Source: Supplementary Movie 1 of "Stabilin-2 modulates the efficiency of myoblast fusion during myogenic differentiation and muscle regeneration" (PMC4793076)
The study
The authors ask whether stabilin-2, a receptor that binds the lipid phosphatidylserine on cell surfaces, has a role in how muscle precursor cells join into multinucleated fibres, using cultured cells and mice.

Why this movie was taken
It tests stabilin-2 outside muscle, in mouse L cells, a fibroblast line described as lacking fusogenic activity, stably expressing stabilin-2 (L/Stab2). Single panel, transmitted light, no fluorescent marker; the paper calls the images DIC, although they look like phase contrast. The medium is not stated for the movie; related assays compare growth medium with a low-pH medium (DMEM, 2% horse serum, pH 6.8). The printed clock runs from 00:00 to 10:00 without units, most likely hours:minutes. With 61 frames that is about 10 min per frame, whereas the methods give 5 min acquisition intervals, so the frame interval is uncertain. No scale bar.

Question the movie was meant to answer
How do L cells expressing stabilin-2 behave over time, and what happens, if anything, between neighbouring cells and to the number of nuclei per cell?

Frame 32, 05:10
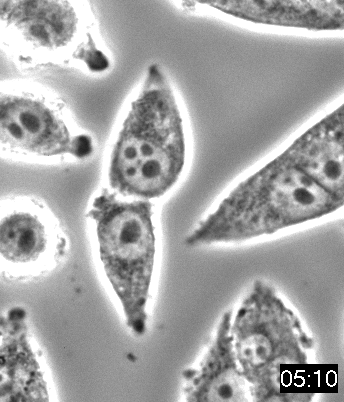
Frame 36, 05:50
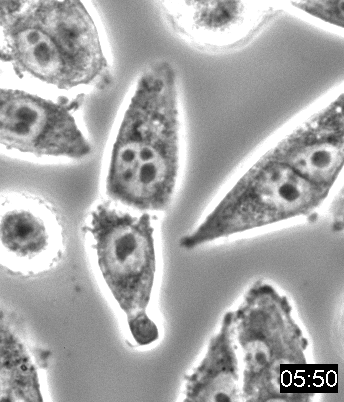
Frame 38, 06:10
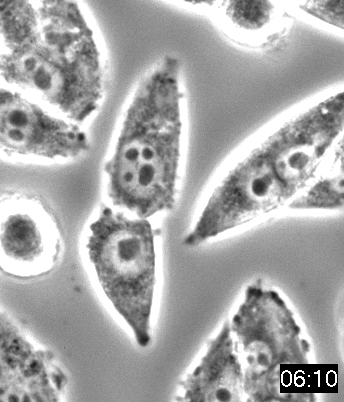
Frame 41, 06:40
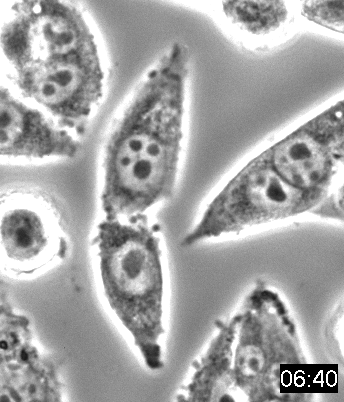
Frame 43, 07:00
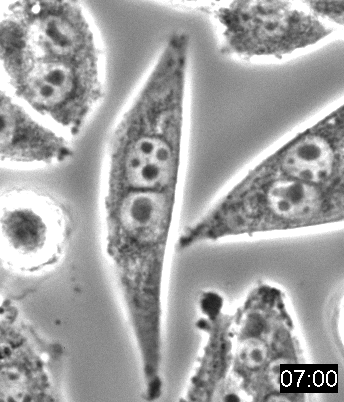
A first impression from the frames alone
Several changes in the oval cell cluster in the half hour before the seam disappears. Seen: after keeping nearly the same orientation for about an hour, the four-nucleolus nucleus turns between 06:10 and 06:40. A pale curled process appears on the free flank at 06:30 and is gone at 06:40, when that flank has a weaker halo and a thin margin. Small dark blebs or vesicles lie along the seam at 06:40. Merger is visible at 06:50. Inference: a change in cortical tension or actin organisation may precede pore opening, or a small undetected pore may already have been open. One event cannot separate these from coincidence.

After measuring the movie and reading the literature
Pre-merger nuclear turn and ruffle look ordinary
Just before two cultured cells merge, one nucleus turns about 25 degrees, a small process appears and dark bodies cross the boundary, but the same cell or its unmerged neighbours show each of these at other times, so in this single event they cannot be called signs of coming fusion.

This rests on one fusion event in one movie. The decisive tests, a dye, an actin or myosin label, and many fusing and non-fusing pairs, cannot be run here, and the controls inside the movie speak against a special pre-fusion programme.

Two touching fibroblasts expressing stabilin-2 merge between 06:40 and 06:50. The first reader's sightings are mostly right. The four nucleoli rotate as a nearly rigid pattern by 8.5, 8.5 and 7.9 degrees in successive frames, 25 degrees in all. A pale curled process stands on the free flank in one frame, 06:30. Dark bodies lie on the seam at 06:40. The weaker halo at 06:40 is slight; the strong loss is at 06:30, at the process only.

Used as its own control, the nucleus had turned 46 degrees in three frames between 03:30 and 04:00 with no merger for almost three more hours. Turns above 25 degrees fill 2 of 27 windows before and 5 of 15 after the event. A neighbouring binucleate cell shifted its nuclear axis by about 22 degrees over the same frames, though another cell pressed on it. Curled processes occur on other cells, and the one at 06:30 faces newly arrived neighbours. Whether the turn simply follows cell reshaping is untested, because the cell-axis measurement failed.

The seam is the best part. I asked how bright the boundary remains along the darkest path joining the two cells. At 06:40 the value is 140, as in the merged cell (124-140), while 16 of 16 earlier frames give 170-234. The link is a narrow chain of bodies at the left end. But a neighbouring pair that keeps its boundary to the end gives 140 in 1 of 42 frames and 150 or less in 5 of 42. Dark bridging therefore does not by itself show an open pore. Contact or an opening at 06:40 remains possible, about 30%.

The paper uses the movie only to show that fusion happens. Its figure includes 06:30 unmarked and skips 06:40 and 06:50. Cortex weakening linked to phosphatidylserine and protrusions at fusing contacts are already described in other cells. Fibroblast nuclear rotation is known by the title of a paper I could not open.

Conclusion: ordinary motility coinciding with fusion, about 75% likely. What is seen is a sequence in one pair; the cause is untested, and the tension hypothesis is not supported.

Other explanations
1. Close contact or a small opening already present at f41 (06:40): about 30%, for the seam component only. For: bridge value 140 at f41 equals the merged frames, and 0 of 16 earlier frames reach it. Against: the never-merged pair reaches 140 in 1 of 42 frames and 150 or less in 5 of 42; the bridge is a chain of round bodies that could lie over the seam; no dye; 10 min sampling by the clock.
2. Co-ordinated fall in cortical tension or actin reorganisation before opening: about 10%. For: three changes in 30 min; PS-linked cortex weakening is proposed for osteoclast fusion. Against: process on the free flank; halo loss local and one frame; turn within baseline; no tension or actin readout.
3. Turn passive, from reshaping of the cell: about 30% as a contributor. For: the apex moves up and right over f38-41 by eye. Untested: the automatic cell axis failed.
4. Imaging artefact: under 5%. Rigid fit to 1-2 px, no duplicate or jump.
5. Out-of-plane tilt read as rotation: 5-10% contribution; nucleolar spacing goes from 15.9 to 18.6 px over f38-41.

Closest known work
Nearest opened for the idea: PMC12312182 (preprint, abstract only): PS exposure weakens cortex-membrane attachment and promotes osteoclast fusion. Same idea of cortex change aiding PS-linked fusion; different cell type, and no nuclear turn or free-flank process in the abstract.
Nearest opened for the image: PMC4256407 (passages): dynamic membrane protrusions evident before Drosophila myoblast fusion, at the contact rather than the free flank.
PMC7613732 (passages): lower membrane tension in an early window (about 2-24 h) linked to C2C12 fusion; different time scale, measured.
PMC8523994 (passages): blebbing supports myoblast migration and fusion.
PMC8005811 (passages): review of PS signalling in fusion, including stabilin-2.
PMC3972233 (passages): nuclear motility in glioma cells; one movie legend states the nucleus does not rotate. Its reference list gives Levy and Holzbaur 2008, 'Dynein drives nuclear rotation during forward progression of motile fibroblasts'; that paper (PMC2819424) could not be opened, so only the title is used.
PMC4793076 (source, passages): same movie, fusion only.
PMC6203814 (search hit): not opened.
Left as new after these: only a possible bridged frame before merger in a stabilin-2 fibroblast, 1 event, not specific in the control.

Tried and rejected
Sustained loss of flank halo at 06:40: rejected, strong loss is local and in f40 only. Seam bridging as a specific sign of fusion: rejected after the control pair reached the same value without losing its boundary. Automatic bleb count: rejected, misses a visible bleb at f38. Cell-axis mask: leaked, not used. Nucleolus tracks for f1-8 and f61: dropped, on wrong spots. Upper-left binucleate cell as a second fusion: its second nucleus comes into view as a rounded cell spreads, so fusion there cannot be shown. Right-hand cell axis at f37: failed. Lower cell's nucleus: one irregular nucleolus, not used for rotation. Searches for nuclear turning before fusion found nothing relevant, weak evidence of absence because only titles and abstracts are searched.

